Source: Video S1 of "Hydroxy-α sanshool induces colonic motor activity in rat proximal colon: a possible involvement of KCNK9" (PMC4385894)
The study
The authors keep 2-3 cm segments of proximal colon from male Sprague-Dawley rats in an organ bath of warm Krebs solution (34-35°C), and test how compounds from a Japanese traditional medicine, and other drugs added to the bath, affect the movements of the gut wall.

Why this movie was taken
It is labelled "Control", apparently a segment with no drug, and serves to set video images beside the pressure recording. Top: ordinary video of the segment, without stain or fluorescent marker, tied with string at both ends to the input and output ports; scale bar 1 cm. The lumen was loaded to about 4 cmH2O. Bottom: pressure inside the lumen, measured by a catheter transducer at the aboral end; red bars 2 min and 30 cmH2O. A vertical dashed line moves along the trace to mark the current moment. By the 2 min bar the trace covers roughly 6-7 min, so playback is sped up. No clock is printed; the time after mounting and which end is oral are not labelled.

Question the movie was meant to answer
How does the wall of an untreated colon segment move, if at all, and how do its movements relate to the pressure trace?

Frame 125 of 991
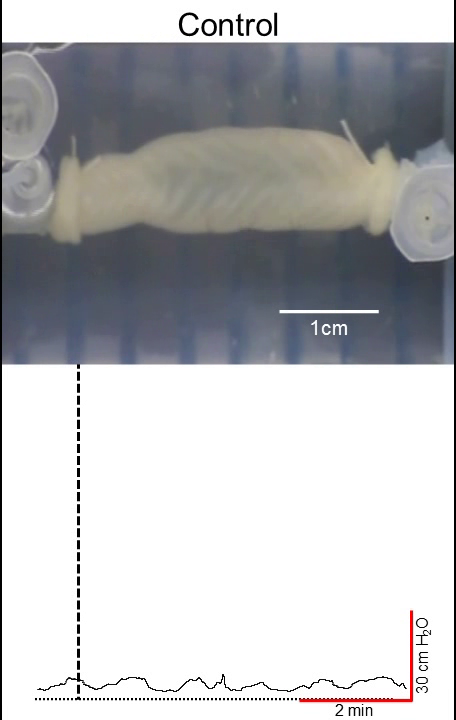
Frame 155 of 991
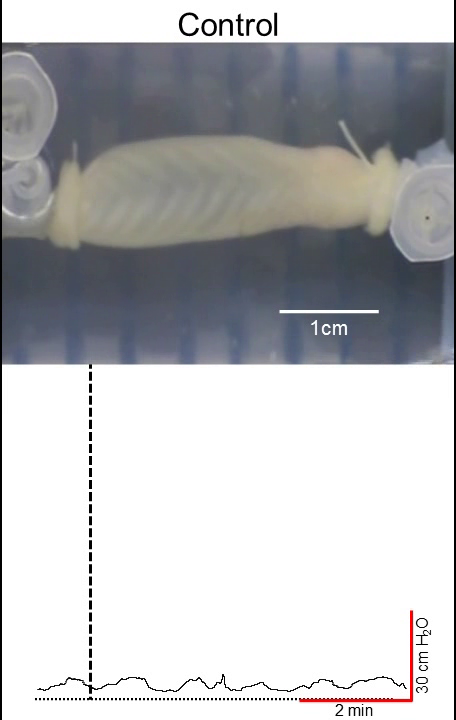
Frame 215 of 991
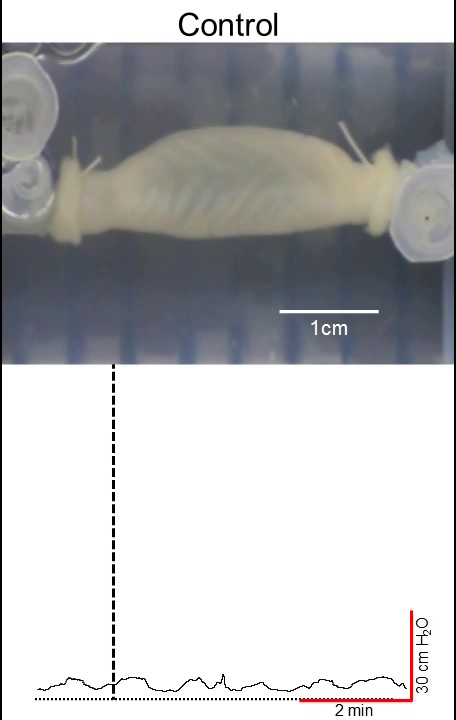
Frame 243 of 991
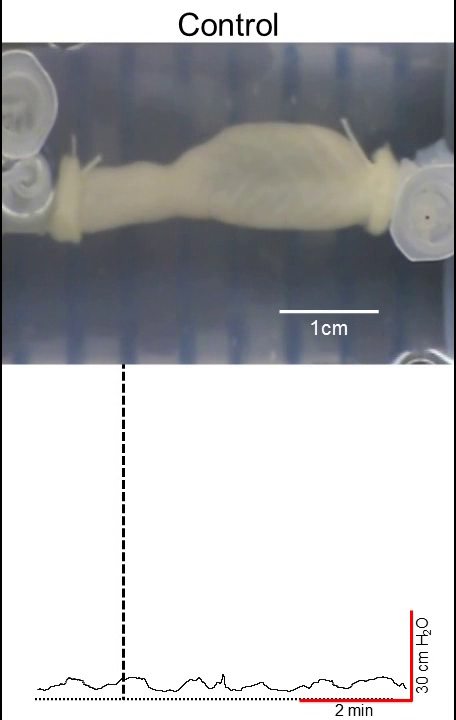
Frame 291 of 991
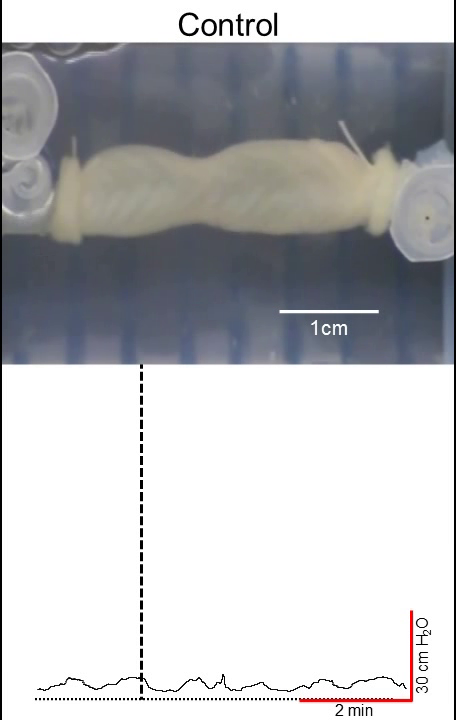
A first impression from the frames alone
Steady initiation but graded spread, with every third wave crossing the segment. Seen: necks start about every 61-75 s at the same end. Their strong spread runs short, mid-segment, near full length, short, short, near full length. The third and sixth waves reach the thread end as strong rings (frames 387-513, 857-977). The first, fourth and fifth lose strong narrowing within about 1 cm. The longest interval (about 75 s) precedes a weak wave (the fifth), while intervals of about 62-66 s precede the two crossing waves, so longer rest does not simply buy better spread. Inference: initiation and recruitment may be controlled separately. Recruitment could build over cycles and reset after a crossing wave (facilitation, or a slower modulating rhythm near 3 min). Six waves cannot exclude chance.

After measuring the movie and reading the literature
Regular gut squeezes vary mainly in the middle
In one undrugged piece of rat colon, six regular squeezes pinch the middle to very different depths, but the far end narrows once in every cycle, so the idea that only every third squeeze gets across is not supported.

An isolated piece of rat proximal colon, without drug, squeezes rhythmically. I measured its width along its length through the whole movie: one segment, six waves.

First, what went against the claim. Only every third wave was said to cross. The far end narrows after six of six squeezes; wave 2, scored as stopping mid-segment, gives an aboral ring of 0.59 cm, as deep as wave 3 there (0.60 cm). The pattern of three has two repeats, permutation p = 0.20. A build-up and reset is not supported, though six waves cannot exclude it.

What stands: squeezes start at the oral end every 60-74 s, and unbroken strong narrowing reaches 0.74, 1.31, 2.33, 0.90, 0.69 and 2.33 cm. Two of six cross at cut-offs of 0.70-0.85 cm; one does at 0.65 and three at 0.90. No splices explain it. Neither prior volume (p = 0.79) nor preceding rest (p = 0.19) orders the depths.

My own reading has a limit. I first took the aboral narrowing as each wave arriving, 1:1. The faint mid-segment dip in the weak waves did not beat a random-phase null. And the lag from oral squeeze to aboral narrowing varies (SD 6.9 s), whereas the aboral trough precedes the next oral trough by 23.2 s with SD 1.1 s in six of six cycles; oral intervals match the preceding aboral intervals (r = 0.99, p = 0.025) and not those of the same wave (r = 0.04). Other sites and smoothings give p = 0.008-0.067. The far end half-reopens about when the next oral squeeze starts. So the ends may be coupled through displaced fluid or reflexes; which end leads is unknown, and I found this after looking. Waves 3 and 6 plainly travel. Cause is untested.

The other movies have too few undrugged waves for any cycle; undrugged waves in S3 and S5 cross without a gap. The paper's undrugged maps show mostly crossing, unevenly dark streaks and no evident triplets by eye; the passages read do not analyse extent or end-to-end timing. Fig. 2 has pressure only.

Interrupted waves that vanish in mid colon and resume are described in rat. Fluid redistribution as a likely start of the next contraction is discussed for closed rabbit colon, where it does not act at once. Left as new are only this segment's numbers and an after-the-fact delay.

Verdict: graded mid-segment depth confirmed in six waves; one-in-three crossing and a separate recruitment cycle not supported.

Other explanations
1. Facilitation with reset, or a slow rhythm near 3 min (first reader): 2 crossers in 6, p=0.20; aboral ring of wave 2 is as deep as that of wave 3. About 7%; six waves cannot exclude it.
2. Coupled ends rather than transit: see (b). FOR: 23.2 s, SD 1.1, 6 of 6, and reopening near the next oral onset. AGAINST: waves 3 and 6 travel visibly; the timing test was chosen after seeing the data, and p cannot fall below 1/120 (five intervals). About 35%.
3. Filling sets depth: prior volume 1.93, 1.95, 1.66, 1.62, 1.96, 2.03 mL; Spearman with mid width -0.14, p=0.79. No support, n=6; the volume assumes a round cross-section.
4. Preceding rest sets depth: Spearman 0.70, p=0.19, n=5, longer rest with WEAKER mid narrowing. The reader's remark that longer rest does not buy better spread is compatible, not shown.
5. Imaging artefact: no jumps; outlines follow the wall in overlays. Rejected.

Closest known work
NEAREST, PMC3618275 (opened): whole rat colon; 'interrupted LDCs' whose ring is abolished over 1.9 cm of mid colon for about 10 s and then resumes; also tandem contractions and RPMCs (0.8-2.5/min). Same: rhythmic waves lose the ring part-way and narrowing returns aborally. Differs: whole colon, 3-4 mm/s against about 0.4-0.5 mm/s here, no cycle-by-cycle depth in a short proximal segment.
PMC3997013 (opened): closed rabbit distal colon; fluid redistributes after each contraction and passive distension from it is a likely cause of initiation, though it does not immediately trigger the next. Same idea as coupled ends; differs in species, region and in reporting no immediate trigger.
PMC7494877 (opened): small intestine; every few waves terminates at a frequency step with amplitude modulation. Here no aboral narrowing is dropped.
PMC5307310 (opened): rabbit colon; waxing and waning of ripple diameter and pressure.
PMC11101669 (listing only): propagation length of rat LDCs as a variable.
LEFT AS NEW: only the cycle-by-cycle numbers in one segment, and the steady aboral-to-next-oral delay, found after the fact.

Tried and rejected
Period three (p=0.20), preceding interval (p=0.19), prior volume (p=0.79), lag-1 correlation of mid width (-0.28): none supported at n=5-6. Sheared stack of the weak mid dip: below the null's 95% level. Steady same-wave lag, expected from simple transit: not found, SD 6.9 s and r=0.04. Volume against pressure r=-0.35. Independent pacing of the two ends in random order: delay SD of 1.1 s is near the lower 1-5% of the null (0.53-3.08 s), but site and smoothing choices weaken it to SD 3.3 s. First cursor detector caught the frame border, fixed in a check. Published maps were read by eye only; figure files were not available to scripts.

